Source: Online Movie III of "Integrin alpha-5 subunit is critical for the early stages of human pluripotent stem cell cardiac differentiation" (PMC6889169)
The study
The authors differentiate human embryonic stem cells into cardiomyocytes and use doxycycline-inducible CRISPR interference (dCas9-KRAB plus a guide RNA) to lower expression of the integrin alpha-5 subunit, a fibronectin receptor subunit, during the first days of differentiation.

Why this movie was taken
It shows the doxycycline-treated condition at day 15 of differentiation, at low magnification (4X); untreated cultures and a 10X view are in separate movies. The cells derive from the HES3 NKX2-5eGFP/w line, in which eGFP (green) reports expression of the cardiac gene NKX2-5. The culture appears to be the monolayer protocol. Single panel: the first frame is a grey transmitted-light view and the last is green fluorescence. A mouse cursor and screen-like texture suggest a recording of a monitor. No clock or scale bar is visible; the frame interval is not stated.

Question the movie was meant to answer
After doxycycline treatment, what does the day 15 culture look like, how are the NKX2-5-eGFP cells arranged, and is there any movement?

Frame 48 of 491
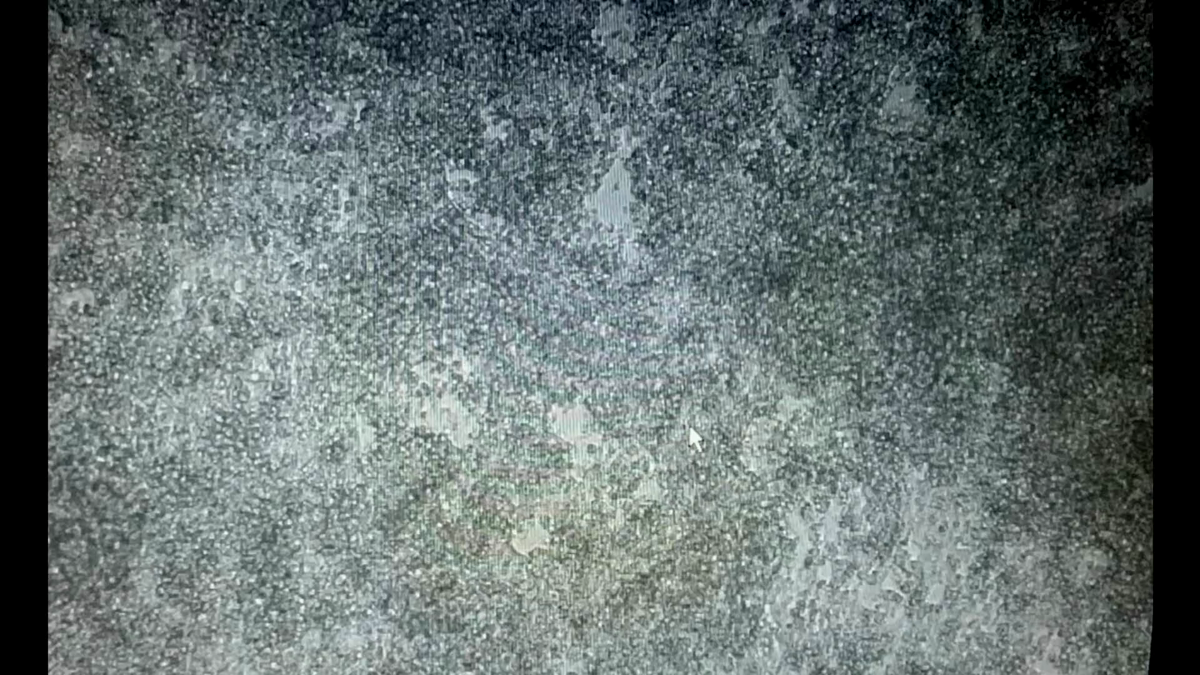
This culture descends from human embryonic stem cells pushed toward heart muscle. In such differentiations, cells normally exit pluripotency, pass through mesoderm and become cardiac progenitors that switch on NKX2-5; their cardiomyocyte progeny assemble sarcomeres, couple through gap junctions and, by about day 15, usually beat as connected sheets. Integrin alpha-5 pairs with beta-1 to bind fibronectin, linking matrix to actin and to adhesion signalling that supports spreading, survival and mesodermal migration. Here doxycycline induced dCas9-KRAB to repress the alpha-5 gene in the first days, so the movie asks what that early loss leaves behind: whether cells still form a sheet, express the NKX2-5 reporter and contract.

At this moment the cells cover most of the dish as a dense, granular layer, so enough adhesion survived, or was replaced by other integrins, to keep a large population attached. The many bright, refractile points are probably rounded cells or debris on or within the layer. Smooth patches interrupt it, likely bare substrate or very flat cells; the knockdown could contribute, but uneven seeding or ordinary cell loss could too. No thick strands or ridges of muscle stand out. Transmitted light cannot reveal cardiac identity, and one frame cannot show beating.

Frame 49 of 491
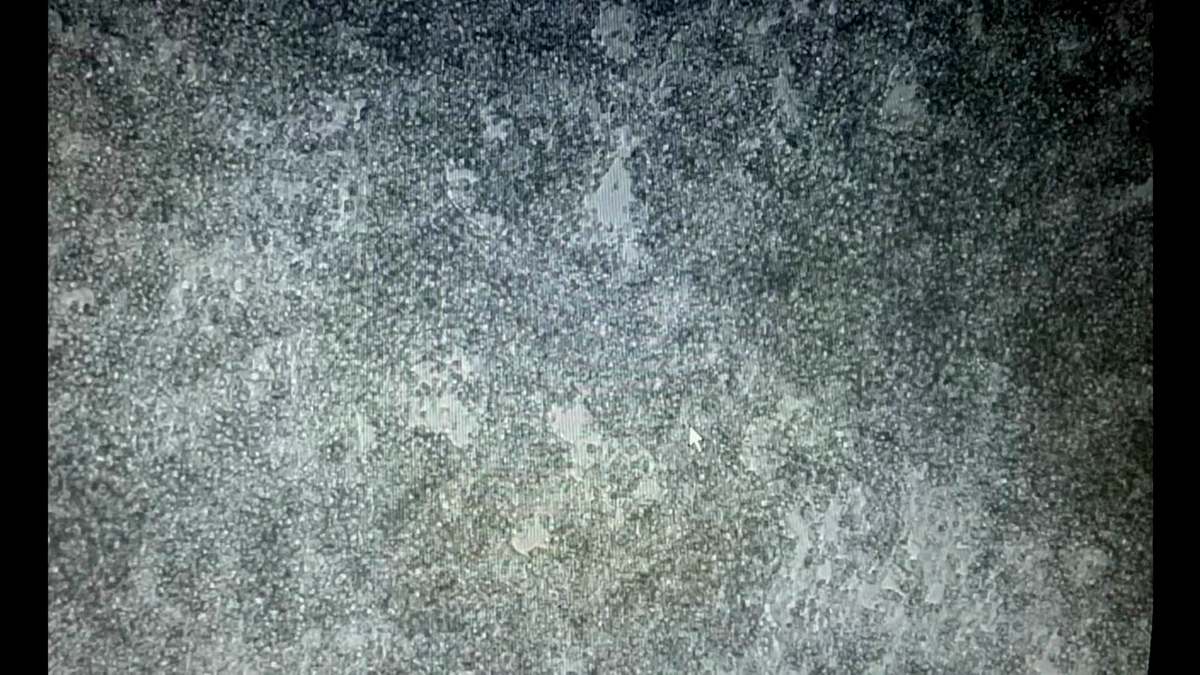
The cell layer is relaxing from a contraction that was already under way when this view opened. Over this single step, cells beside the large upper gap spread outward from a common centre by a very small fraction of a cell width. Camera drift would carry every cell the same way, whereas here neighbours move apart, as they do when shortened cardiomyocytes let go and the stretched cells and matrix around them recoil. The shifting bands across the middle come from filming a monitor and are not a contraction wave.

The movement is too small to see by eye at 4X, and one step gives neither its full size nor a rhythm. It does suggest that doxycycline treatment left at least some cells able to pull on the layer. Their cardiac identity still awaits the NKX2-5-eGFP signal.

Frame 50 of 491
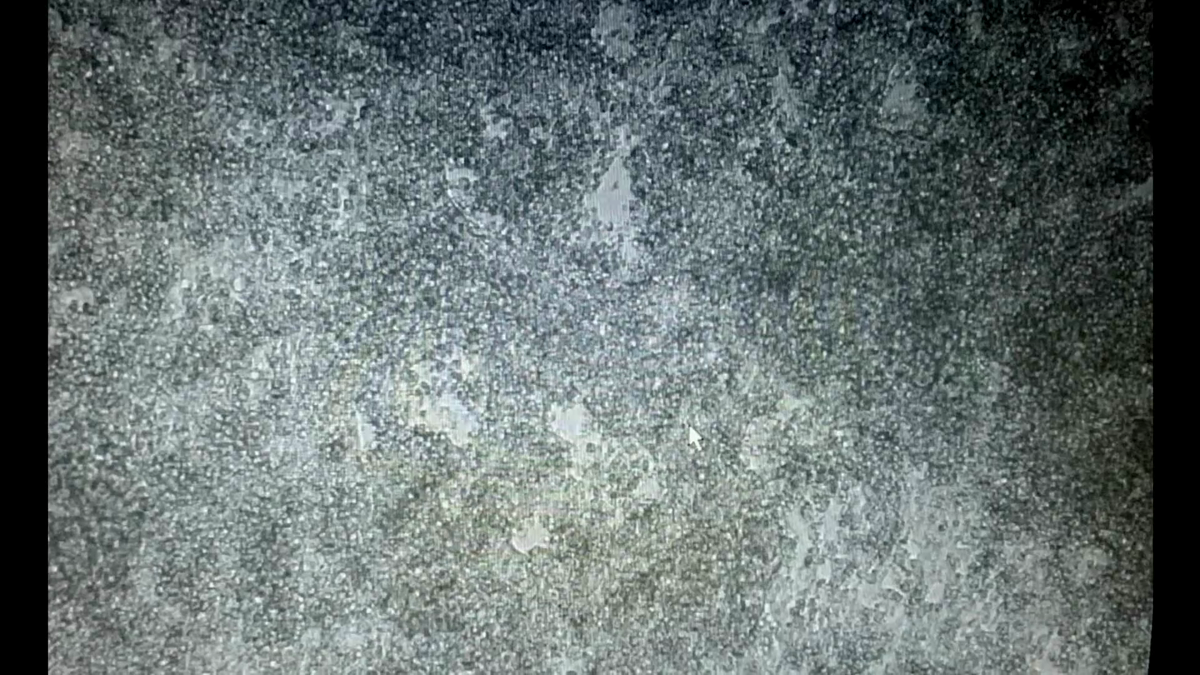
The cell layer keeps relaxing: cells beside the large upper gap move apart by about as much again as in the previous step, in the same outward pattern. Two successive steps in one direction fit the falling phase of a beat, in which calcium leaves the sarcomeres, the cells lengthen, and neighbours and matrix spring back. The tint and fine banding change as well, but these come from the filmed monitor.

The dark bodies inside the gaps keep their places. They may be attached cells, held by whatever adhesion receptors remain, but settled debris would look the same. Two steps do not show how often the layer beats, so they say nothing yet about whether early alpha-5 knockdown changed its pace or strength.

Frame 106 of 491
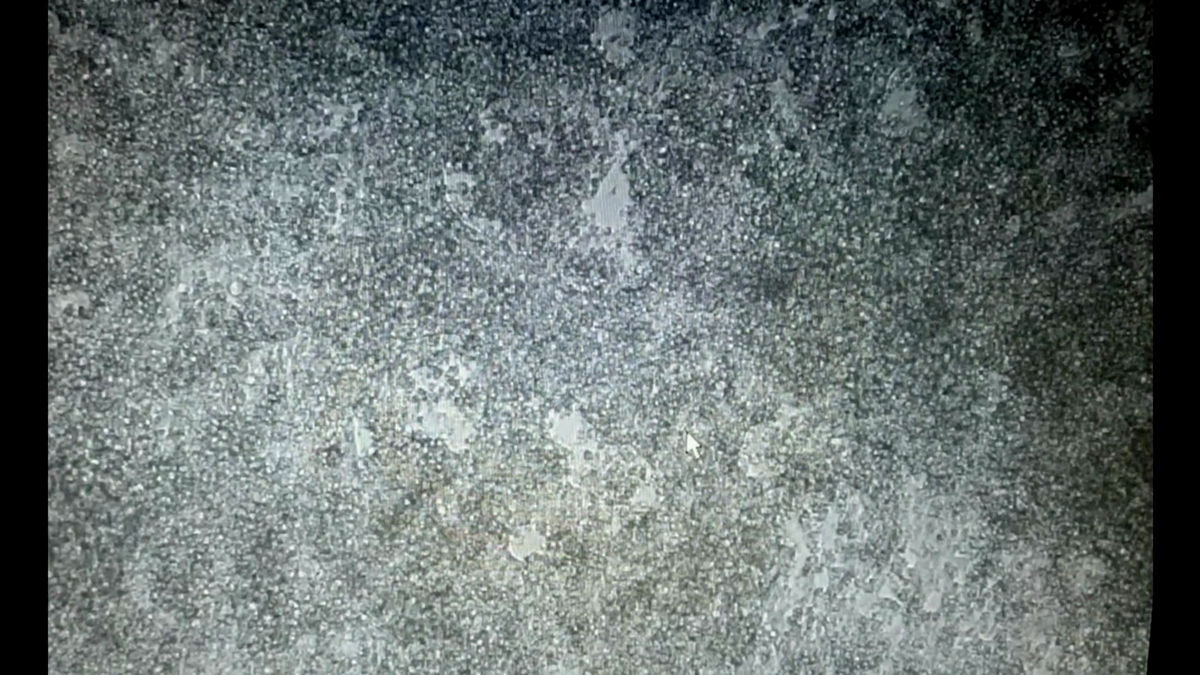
The cell layer finishes relaxing within about the first ten frames, a third to half a second at ordinary video speed, and then rests for the remainder of this stretch. During the rest the gaps keep their shapes and no patch of cells converges or recoils. The slight displacement of the whole field carries the mouse cursor with it and comes from the recording.

A quick return to rest followed by about 45 quiet frames, one and a half to two seconds at that speed, is what a slowly paced cardiomyocyte layer would show between beats. The pause therefore does not imply that cells lack sarcomeres or coupling. What sets its length, whether few pacemaker-like cells, cooling outside the incubator or altered maturation after alpha-5 loss, cannot be read from stillness.

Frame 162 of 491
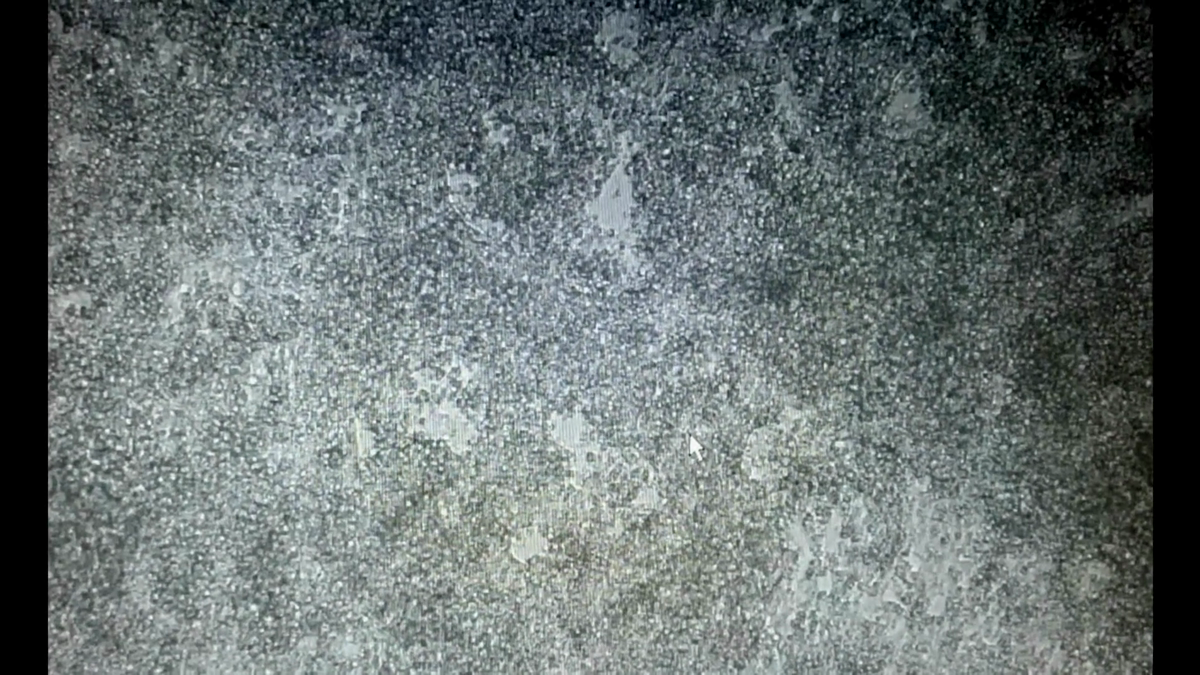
The layer beats once in this interval. Starting near frame 115, cells beside the large upper gap are drawn toward a common centre, reach their greatest shortening about eight frames later, near frame 123, and are mostly relaxed by frame 135, with a slow tail of recoil after that. At ordinary video speed the whole twitch lasts under a second, as expected for cardiomyocytes. The sampled views before and after both fall in the rest, so the beat shows only in the frames between.

The shortening patch loses about 4% of its area while strips of layer next to it are stretched, so contractile cells are pulling on more compliant or passive neighbours. Most cells move by less than their own width, which explains why the beat is easy to miss at 4X. Different parts of the moving area reach half of their shift within about three frames of each other. That fits electrically coupled cells, though passive tugging would also look nearly simultaneous.

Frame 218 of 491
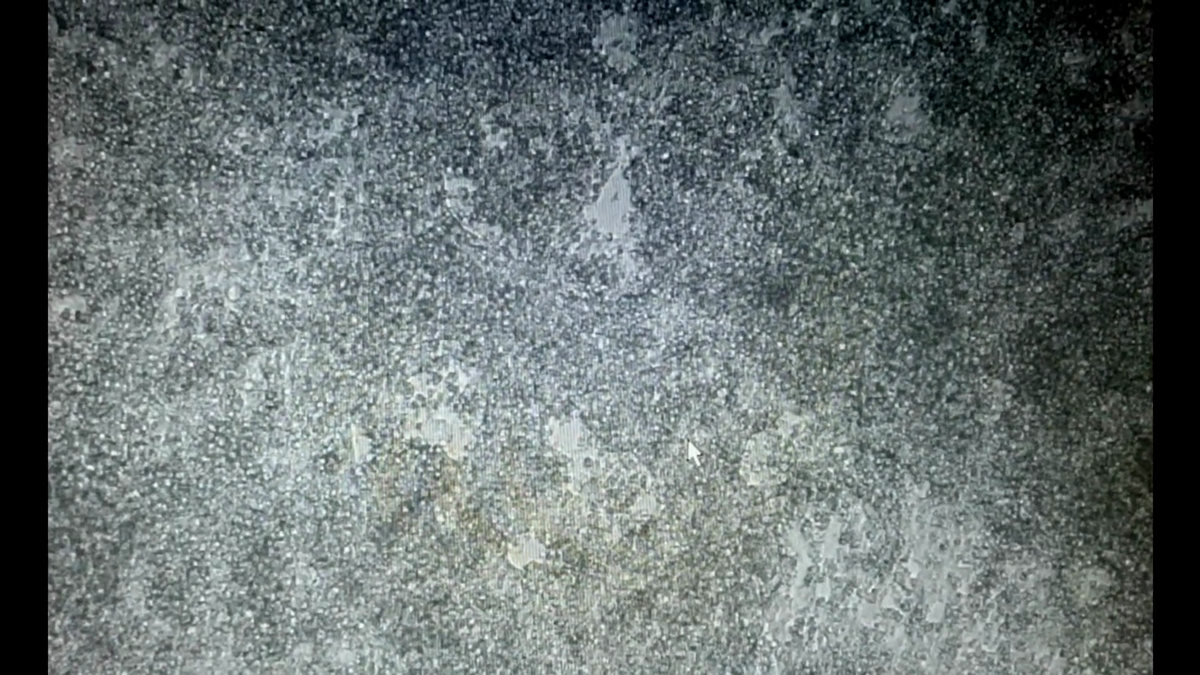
The layer beats a second time. Cells beside the large upper gap again converge on the same patch, beginning near frame 192 and peaking near frame 200, then relax mostly by frame 213. The same patch shortens and the same flanking strips stretch as before, so contraction here has a fixed geography: one group of cells drives the movement while others are carried along.

The two peaks lie about 78 frames apart. If this was filmed at 25 to 30 frames per second, that is roughly one beat every 2.6 to 3.1 seconds, about 20 beats a minute, with most of each cycle spent at rest. Moving cells across the field again reach half of their shift within about three frames of one another, and the early and late places match those of the previous beat, which suggests repeatable coupling. The slow pace could come from cooling, few or weak pacemaker cells, or altered maturation after alpha-5 knockdown; this movie alone cannot choose.

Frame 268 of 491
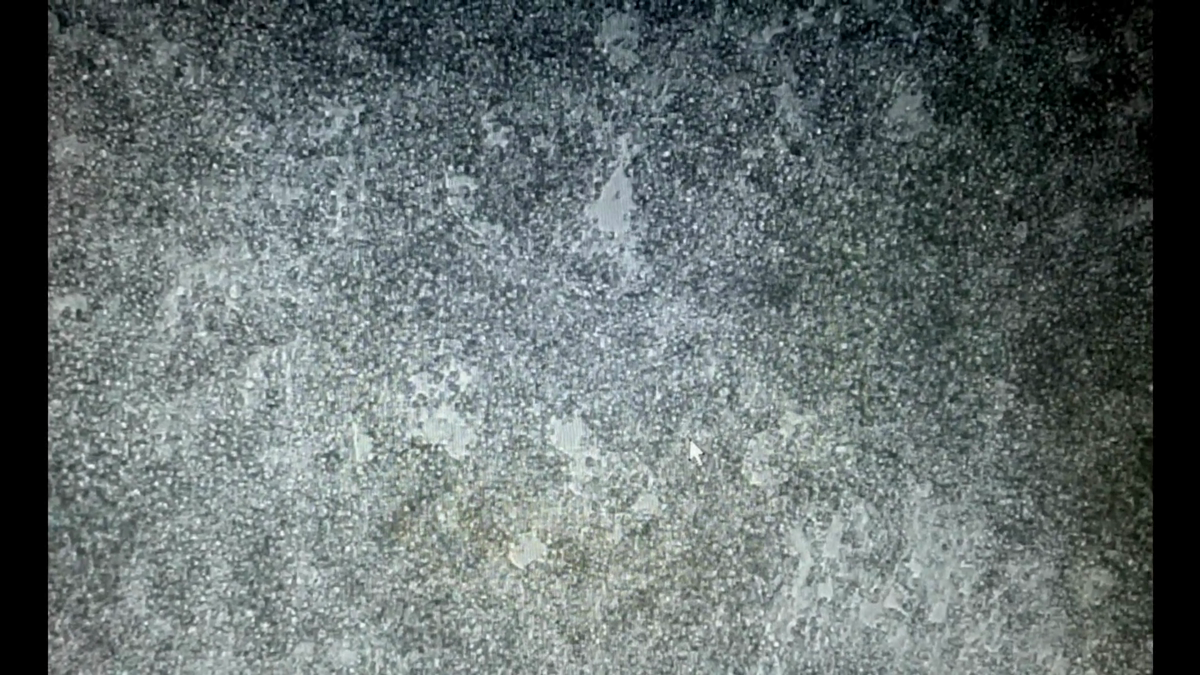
The layer completes the last slow part of its recoil and then rests through this interval: cells that had been drawn toward the patch beside the large upper gap are back in place, and the gaps keep their outlines. Small shifts carry the cursor along and so belong to the recording.

This pause fits the rhythm already seen. About 68 frames separate the previous peak from the end of this interval, less than the roughly 78 frames between the two earlier peaks, so no new beat is due yet. The long rest is useful to the cells in a working heart, because calcium is cleared and the sarcomeres lengthen before the next excitation; here it mainly tells us that pacing is slow. Which cells drive the contraction still awaits the NKX2-5-eGFP signal.

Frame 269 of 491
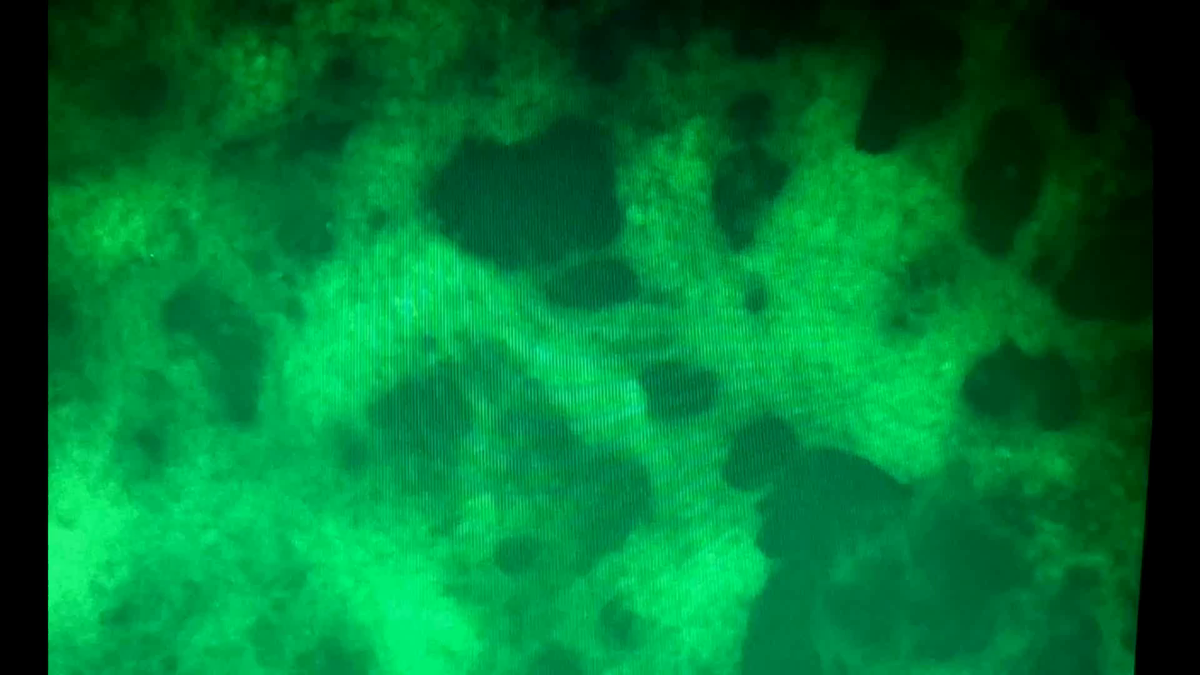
The culture contains abundant cardiac-lineage cells: NKX2-5-eGFP comes from broad, interconnected sheets and bands. The jump is a switch to fluorescence, not sudden gene activation. Several earlier gaps seem to fall inside reporter-low areas, so this is probably the same field. Those areas extend well beyond the bare patches, which suggests that reporter-negative or weakly expressing cells, perhaps non-cardiac, surround many gaps. The smooth, rounded margins and narrow bridges between holes could reflect tension in a cohesive sheet, or uneven seeding and lineage sorting.

The patch that shortened in transmitted light lies where a broad, bright reporter-positive sheet now appears beside the two upper central holes, so NKX2-5-expressing cells are good candidates for the force. Expression alone does not predict contraction, because eGFP also marks progenitors. Abundant reporter after doxycycline agrees with other work in which blocking alpha-5 did not stop human stem cells from becoming cardiomyocytes, whereas blocking alpha-4 did [PMC9236614]. Brightness depends on layer thickness and illumination, so it is not a simple measure of expression.

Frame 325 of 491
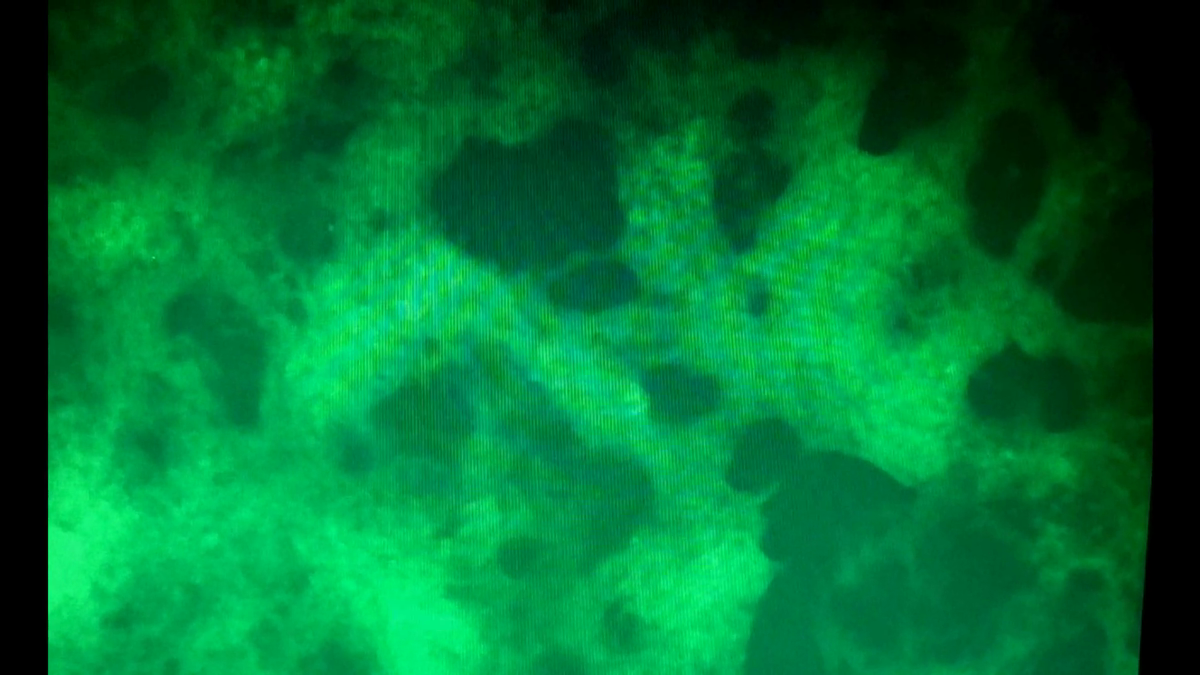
The NKX2-5-eGFP sheet beats at the start of this interval. Reporter-positive cells start to shift within the first few frames, stay most displaced from about frame 273 to 279, and are back near rest by about frame 287, after which the sheet stays quiet. The cells shift in the same pattern as in transmitted light, which makes it more likely that both views show the same field and the same contractile patch. Screen interference blurs this beat, so its exact shape is uncertain.

The thin bridges between neighbouring holes show no obvious bowing, because the movement is less than a cell width at 4X. The rippling bands over the brightest sheets are interference, not a contraction or calcium wave, which eGFP would not report anyway. Contraction in the reporter-positive sheet shows that some NKX2-5-expressing cells here probably have working sarcomeres, although cells without the reporter could still be pulled along passively.

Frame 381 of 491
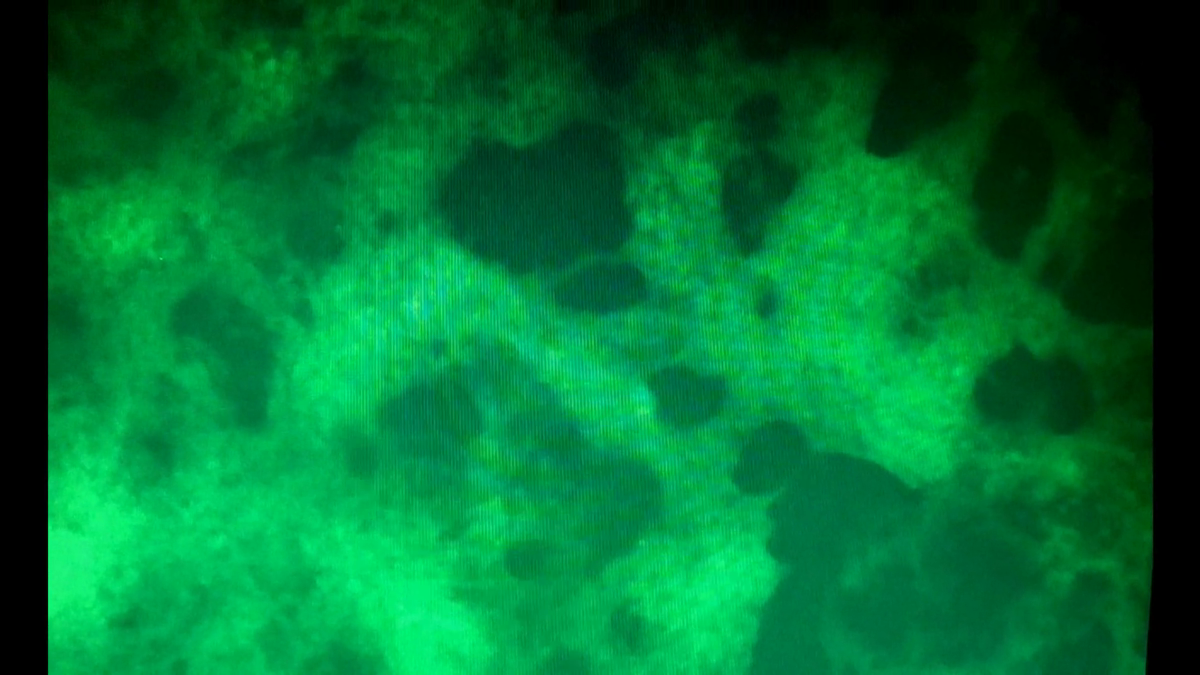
The NKX2-5-eGFP sheet beats again. From about frame 344 reporter-positive cells converge within the broad bright sheet beside the two upper central holes, peak near frame 352, and are mostly relaxed by frame 365. The shift is again less than a cell width, and the geography repeats: the same sheet shortens while nearby areas stretch. The small offset shared across the field and the flickering texture come from the recording.

Brightness does not by itself mark the shortening cells. The arched bright band across the dim central area does not shorten as the sheet beside it does, although it carries just as much eGFP. Its cells may be less mature, anchored differently, or stacked so that brightness reflects thickness. eGFP is also long-lived, so the signal reports that these cells have switched on NKX2-5, not how well they contract. In this reporter line eGFP replaces one NKX2-5 copy, and the beating here shows that this does not prevent contraction.

